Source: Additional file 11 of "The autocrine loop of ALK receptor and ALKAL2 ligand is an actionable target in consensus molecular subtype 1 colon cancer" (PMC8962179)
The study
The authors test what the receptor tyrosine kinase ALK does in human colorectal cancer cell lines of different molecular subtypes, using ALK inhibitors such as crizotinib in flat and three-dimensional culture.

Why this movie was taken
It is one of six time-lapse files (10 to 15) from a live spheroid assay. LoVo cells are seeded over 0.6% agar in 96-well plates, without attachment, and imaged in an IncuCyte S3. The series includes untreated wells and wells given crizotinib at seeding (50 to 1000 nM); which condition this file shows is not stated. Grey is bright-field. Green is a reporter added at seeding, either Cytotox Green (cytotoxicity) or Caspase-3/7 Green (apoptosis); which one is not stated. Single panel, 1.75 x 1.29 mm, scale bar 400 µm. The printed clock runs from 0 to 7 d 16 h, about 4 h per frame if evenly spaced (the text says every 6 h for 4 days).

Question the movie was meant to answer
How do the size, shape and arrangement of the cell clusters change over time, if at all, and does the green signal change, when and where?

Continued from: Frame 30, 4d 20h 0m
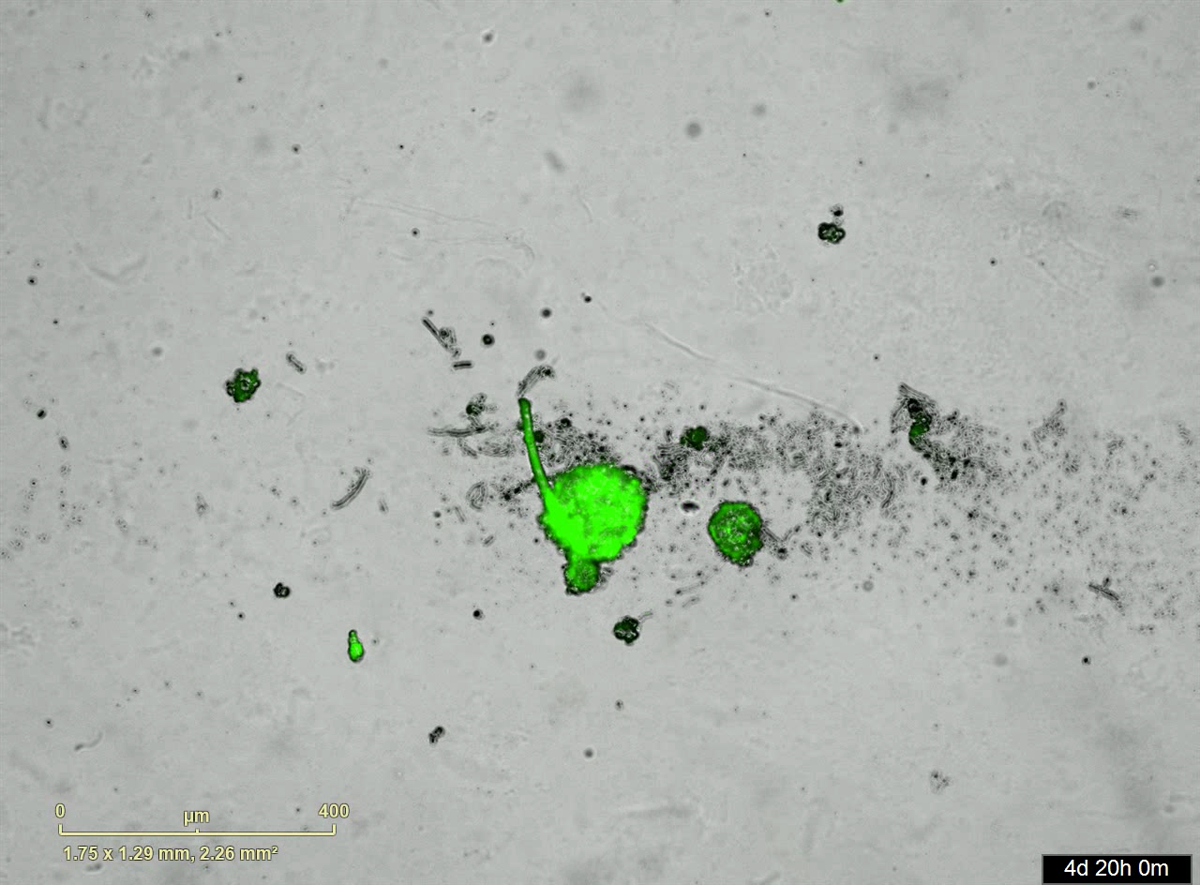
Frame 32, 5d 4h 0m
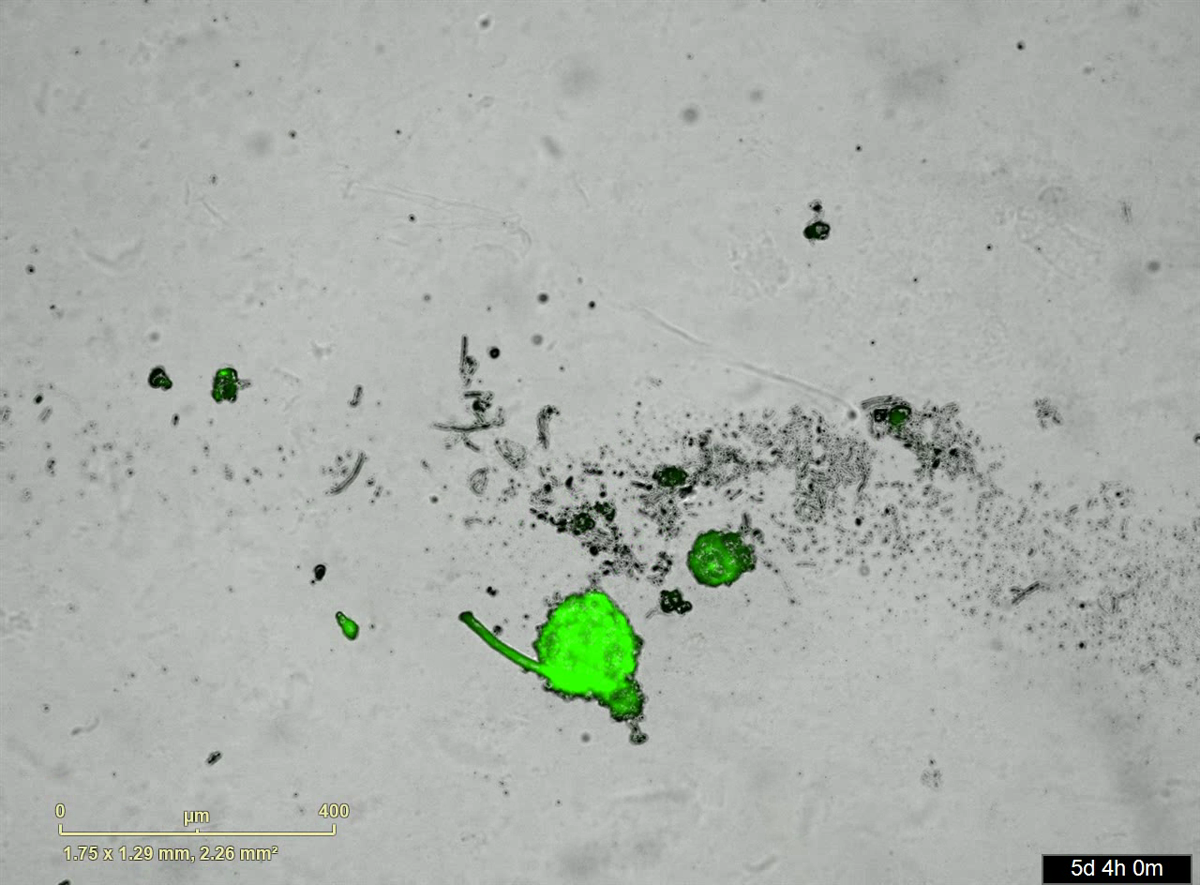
The LoVo spheroid, its knob and the fibre now travel as one mechanical unit. They turn one way in the first four hours, then swing back roughly 80–95° while moving about 170 µm. The knob follows both turns without detaching, so its attachment is durable, though cadherin contacts and grip on the fibre cannot be separated. It is still a narrow-necked knob, with a few dim cells trailing from its tip, so fusion has not advanced.

The spheroid remains about 150 µm across and intact, but more round, dim cells stand at its rim. This could be weakening surface contacts or simply a newly exposed side. It leaves the central debris while one small cluster moves the opposite way, so a concave agar surface alone does not explain transport.

The three-cluster mass broadens as a dim, knobbly flank appears, probably by rolling or loosening; growth is unproven. Its death reporter is essentially unchanged, with the dim flank lowering the average slightly, while the spheroid stays near the display limit.

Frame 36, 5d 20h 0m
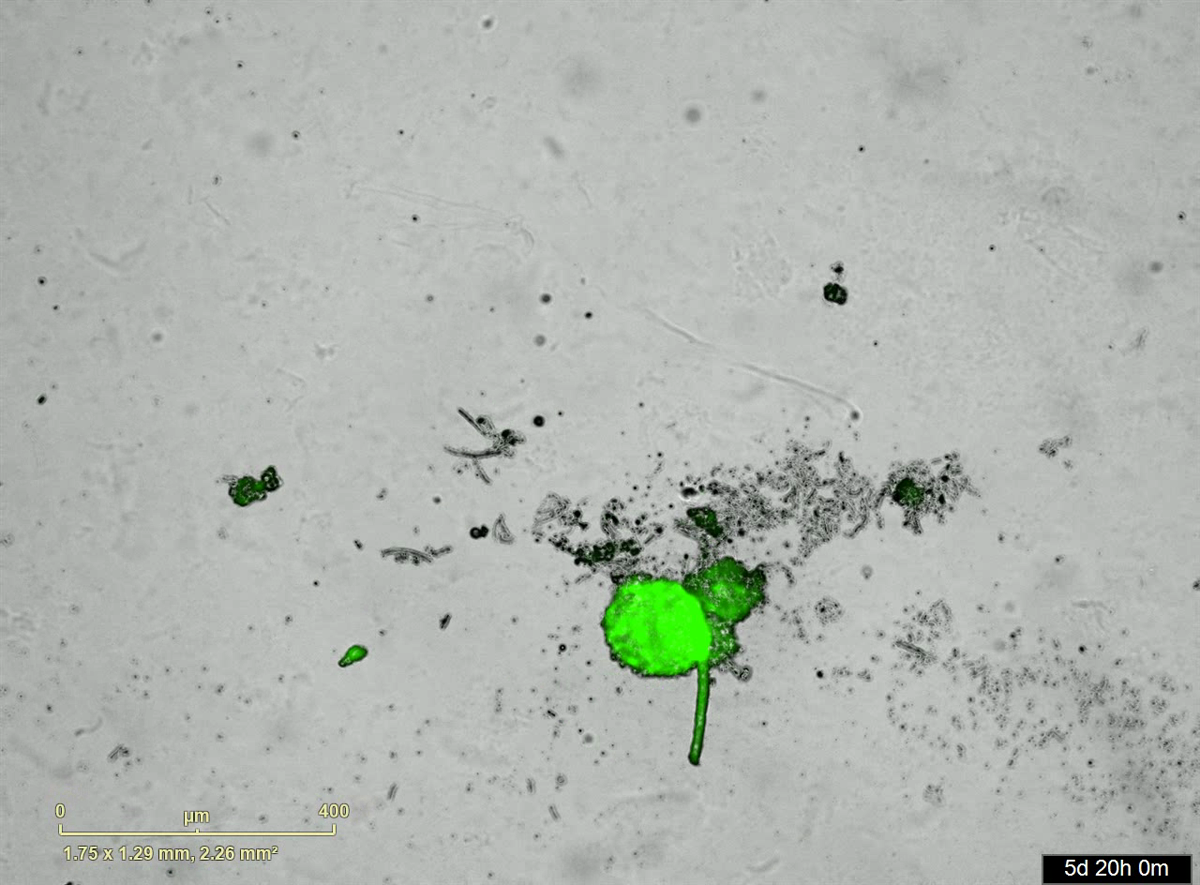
The LoVo spheroid and the three-cluster mass finally meet, through transport and not growth. They stay apart until 5d 16h. In the last four hours the spheroid, with knob and fibre, turns roughly 100° and moves about 100 µm, ending with its flank and knob against the mass. The indented boundary and sharp reporter step mean this is docking, or overlap, without visible fusion. Debris and distant clusters shift in the same interval, so cadherin adhesion can begin only after passive motion brings surfaces together.

Earlier, a small cluster docks on the mass by 5d 12h and is no longer separate at 5d 20h, though the spheroid may hide it. Two clusters at the far left join by 5d 8h and then travel together, showing that late-stage cells remain adhesive.

The mass's dim flank recedes and reappears, favouring rolling over loosening. The spheroid is slightly wider, about 160 µm instead of 154 µm by 5d 16h, a small gain that continues its earlier creep. Its death reporter stays near the display limit. The mass stays moderate and patchy, so contact has not visibly spread death.

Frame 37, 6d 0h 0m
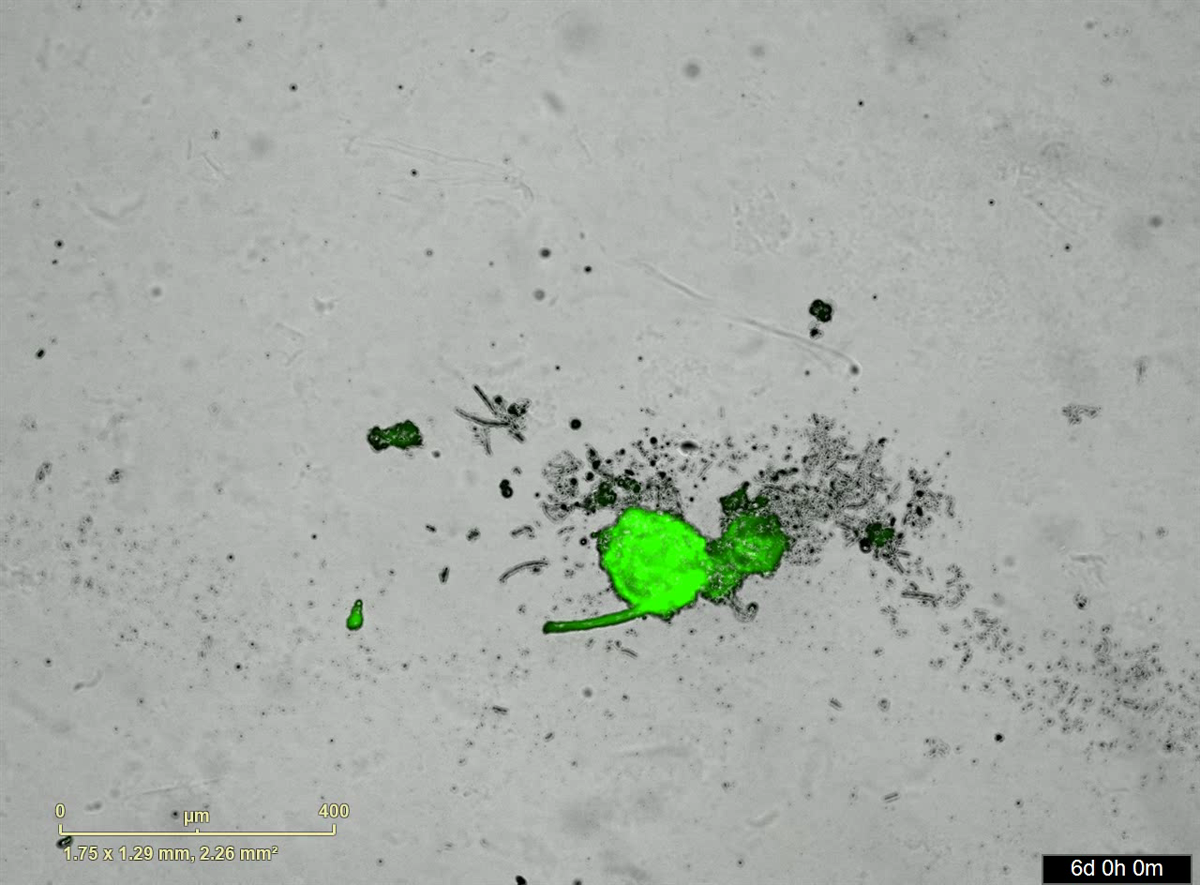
The knob now bridges the LoVo spheroid and the three-cluster mass, and the three drift together as a short chain. The spheroid moves about 100 µm and the mass about 75 µm, while a gap opens between them beyond the knob and their centres separate from roughly 115 to 145 µm. Much of the broad flank contact I reported at 5d 20h was therefore overlap. Cadherin contacts through the knob probably link them, though simple proximity is possible.

The fibre's free part swings about 80° while the knob hardly changes its bearing on the spheroid. This favours cell–cell attachment there over grip on the fibre alone, unless a hidden part of the fibre still runs to the knob.

A small cluster now touches the mass's upper rim, and the joined pair at far left drifts about 220 µm inward as a fuller, single body. The spheroid keeps its size and near-limit death reporter; the mass and knob stay dimmer, so the signal does not visibly spread across contacts.

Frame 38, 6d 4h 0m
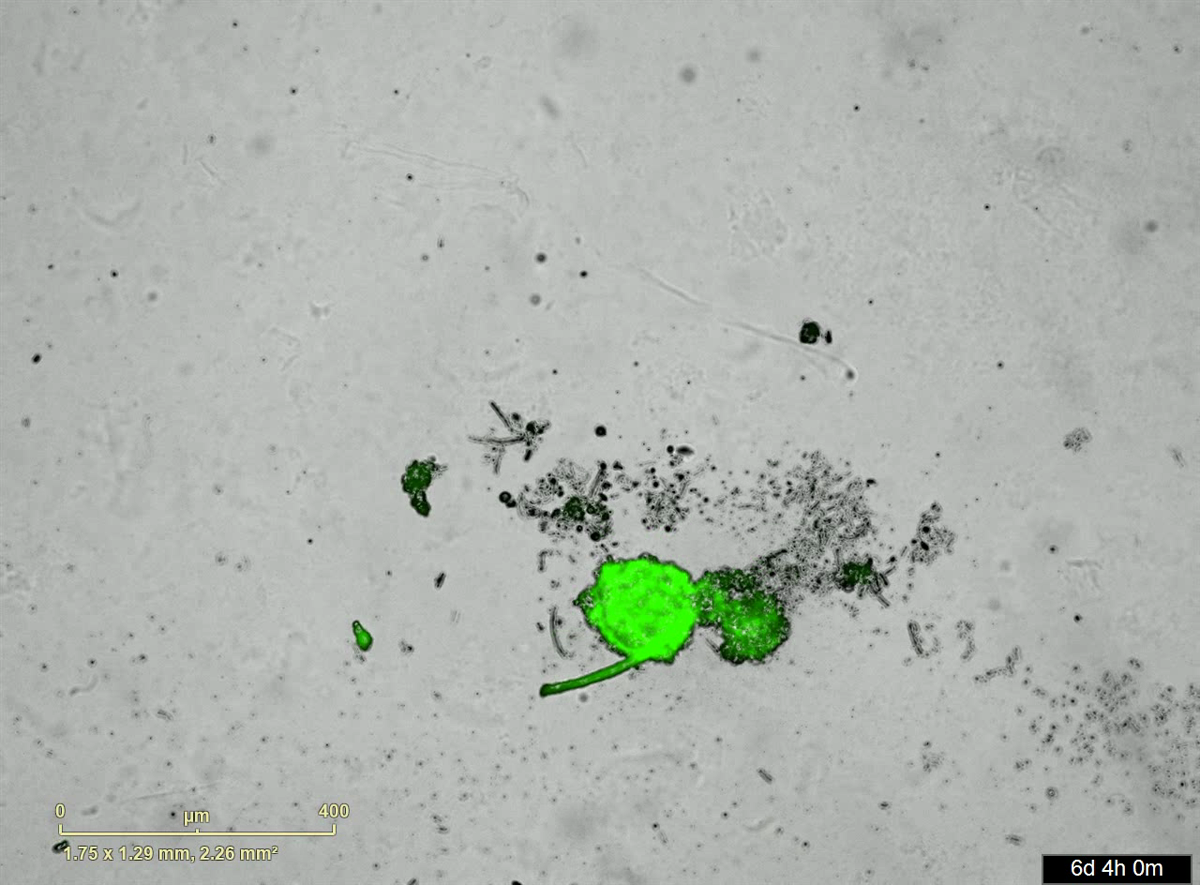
The LoVo chain holds together while moving, which makes true adhesion through the knob more likely than the simple proximity I allowed at 6d 0h. The spheroid travels about 70 µm and the three-cluster mass about 105 µm, yet the knob still spans the gap. The link flexes like a hinge: the mass swings down around the spheroid as the knob tilts the other way. A few cadherin contacts could give such a flexible joint, with no sign of the spreading or shortening seen in the early mergers.

The small cluster on the mass's upper rim is no longer separate and probably forms the dim cells now filling the angle beside the knob. The mass looks knobblier and patchier, through rolling or loosening. The far-left pair turns and again shows two lobes, so calling it a single body was premature.

The spheroid keeps its size and near-limit death reporter. The mass looks dimmer if anything, so contact still has not visibly spread death.

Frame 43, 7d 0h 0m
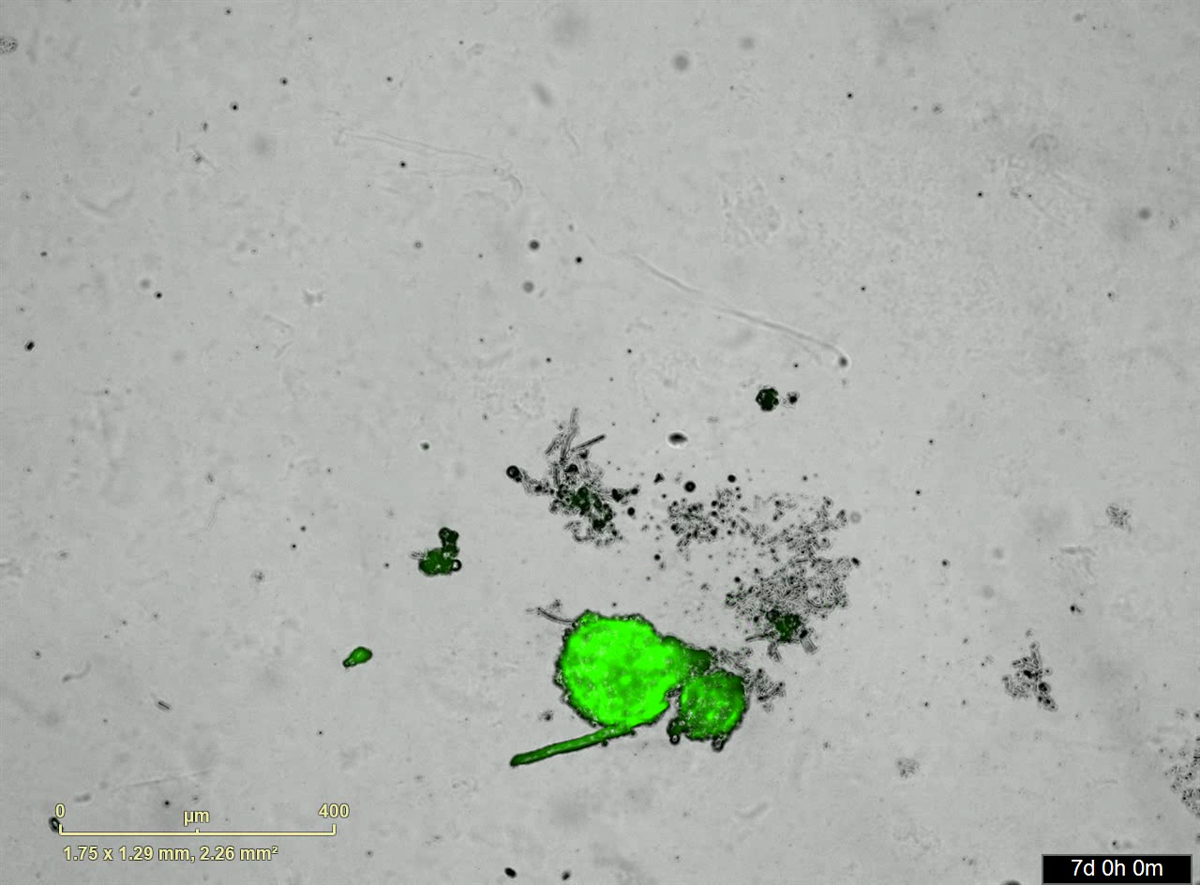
The LoVo spheroid is enlarging while its joint to the chain consolidates without fusing. Its mean width rises step by step from about 160 to 175 µm over these 20 hours. Rolling should make the width fluctuate, so the gain is probably real, though division, swelling, loosening or cells taken in from the knob could each cause it. The knob broadens where it meets the spheroid and blends into its flank as a shoulder, as spreading cadherin contacts would produce, though a slight turn could add to this. In the last four hours the spheroid shifts about 85 µm and the three-cluster mass about 120 µm, leaving the central debris behind, yet their centres stay roughly 145 µm apart and a cleft persists below the knob. That supports real adhesion.

The mass rounds up to about 95 µm across, though round cells stand out from its lower edge; tightening or rolling fits. The far-left pair drifts inward and stays lobed.

The death reporter stays near its limit in the spheroid's outer zone, but the middle becomes mottled and about a tenth dimmer. Light loss through a thicker body, or fading of long-dead cells, could do this. The mass brightens by about a quarter, probably from late, modest death or tighter packing; nothing shows it spreading from the contact.

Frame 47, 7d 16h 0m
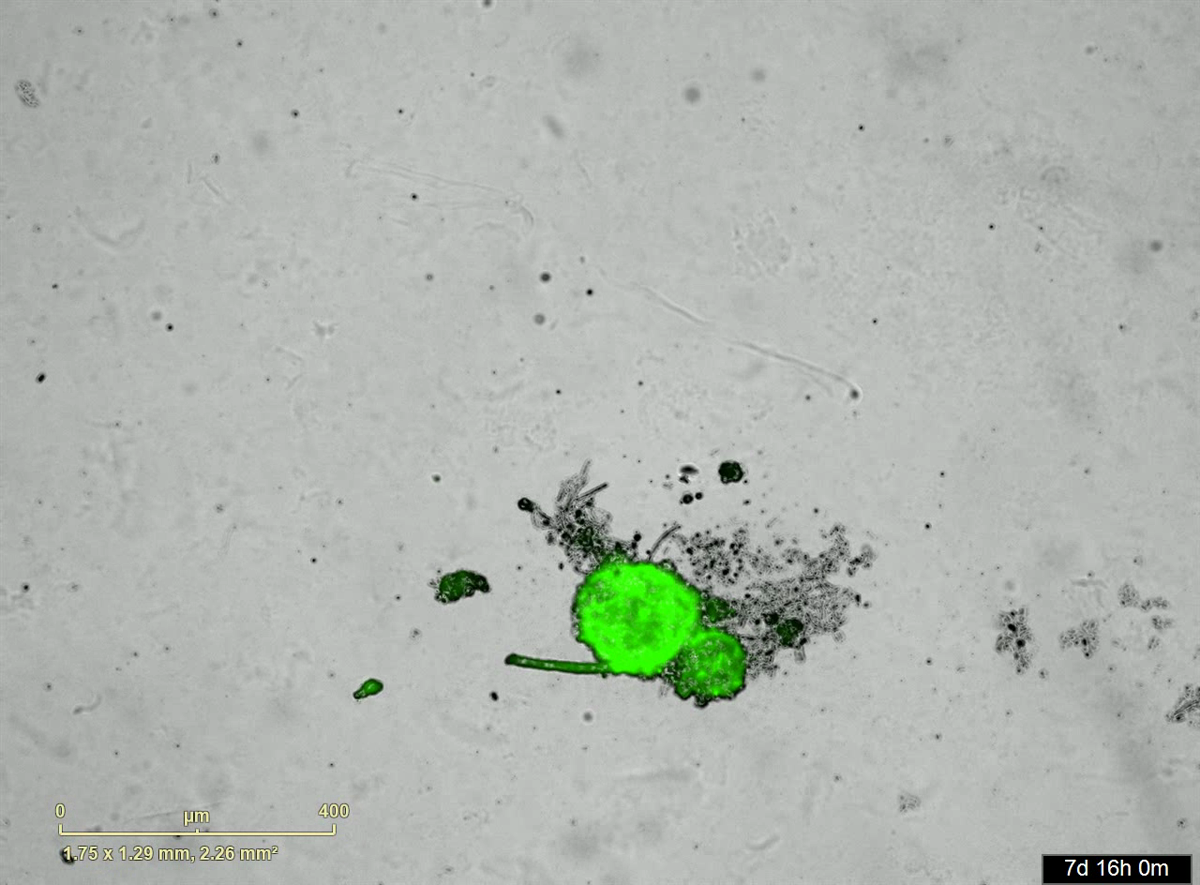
The LoVo spheroid and the three-cluster mass now press directly together. Their cleft closes by 7d 8h, and centre spacing falls from about 145 to 125–130 µm and stays there through the final turns. Cadherin contacts spreading across the new interface are probable, but the sharp boundary shows docking without fusion. The knob reappears as a small dim clump beside the junction, so the shoulder I described at 7d 0h was partly viewing angle. The far-left pair draws its upright lobe into a compact, elongated body, although turning could contribute.

Relative to fixed marks, the spheroid travels about 125 µm back to the debris and touches its dim cells, while the upper-right cluster drifts inward about 90 µm. These late cells still gather mainly by passive transport.

Neither main body visibly grows. The death reporter remains near its limit in the spheroid and moderate in the mass: death appears concentrated in the large body, while persistent cohesion does not prove viability. Crizotinib exposure cannot be inferred from this well alone.

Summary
LoVo cells cannot grip agar, so passive transport brings clusters together, and adhesion then determines what lasts. Loose, knobbly aggregates (0 h) drew together by 12 h. The largest merged with a fibre-bound group at 20 h to 1 d and rounded into a spheroid about 140 µm wide by 2d 16h. Three neighbouring clusters condensed similarly by 1d 16h. Cadherin contacts and actomyosin tension are the likely causes, but neither was imaged.

Later, both bodies recruited or docked neighbours, apparently linked through a knob from about 6 d, and pressed together by 7d 8h without fusing.

A slow trend runs beneath these events. The spheroid widened from about 140 µm (2d 16h) to 154 µm (5d 4h) and 175 µm (7d 0h), fastest after 6d 4h, then held nearly steady. The smaller mass also widened, with recruitment contributing. The death reporter's sum over the large aggregate rose about 2.5-fold in the first 12 h while its footprint shrank, so stacking alone did not cause that rise.

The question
The movie answers the visible changes clearly, but their cause only partly. Clusters become fewer, rounder and more central: compare 0 h, 1 d and 2d 16h. After compaction the large outline expands by about a quarter (2d 16h, 5d 4h, 7d 0h), through proliferation, swelling, recruitment or loosening.

The reporter rises in the large aggregate within 12 h, and the brightening from 1 d to 1d 16h is mostly packing. It stays near the display limit from 2d 16h, with a mottled, slightly dimmer middle by 7 d. The three-cluster mass is dim at first and moderately bright late, while most small clusters stay dim. The limit hides further increases.

The sister files give context. In files 10 and 13 one aggregate expands to roughly 730 and 790 µm by 7d 16h, and the reporter stays central behind a wide dim rim. Here, and in files 12, 14 and 15, the main body stays below about 260 µm in its longest dimension and is bright almost to its edge. In other work crizotinib made LoVo spheroids smaller and denser, with fewer nuclei, and untreated ones frayed [PMC8186796]. This well is therefore probably a treated one, but the file does not state it, starting cell numbers differ, and one well cannot establish dose or target.

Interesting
1. The spheroid enlarges slightly while carrying a strong death reporter, yet far less than files 10 and 13. Live cells may divide among retained dead ones, or dying cells may swell. Confidence in the enlargement is fairly high, in its cause low. EdU labelling, a viability dye and optical sections would separate these.

2. The reporter is strongest in the largest body, yet small clusters stay dim. Limited diffusion, retained dead cells or initial damage could explain this, as could optical thickness. Confidence in the pattern is high, in a size effect low. The two much larger spheroids of files 10 and 13 keep dim rims, so size alone does not make a body bright to its edge. Graded seeding sizes, with signal measured per nucleus in sections, would test it.

3. Early clusters fuse within hours to a day, whereas the last two bodies keep a sharp boundary. Contractility or adhesion may decline with age or death, or rounded bodies may simply fuse slowly; in other aggregates surface tension drives fusion and tissue viscosity resists it [PMC3563668]. Confidence is moderate, with few events. Pairing size-matched young and old spheroids, with E-cadherin and myosin imaging or inhibition, would test this.

4. Files 13 to 15 start with many brightly labelled cells, whereas files 10 to 12 start almost dark and brighten over hours. The two sets probably carry different reporters, and a slow rise suits caspase activation better than dye entering cells already dead at seeding. This is a guess that the plate map would settle.

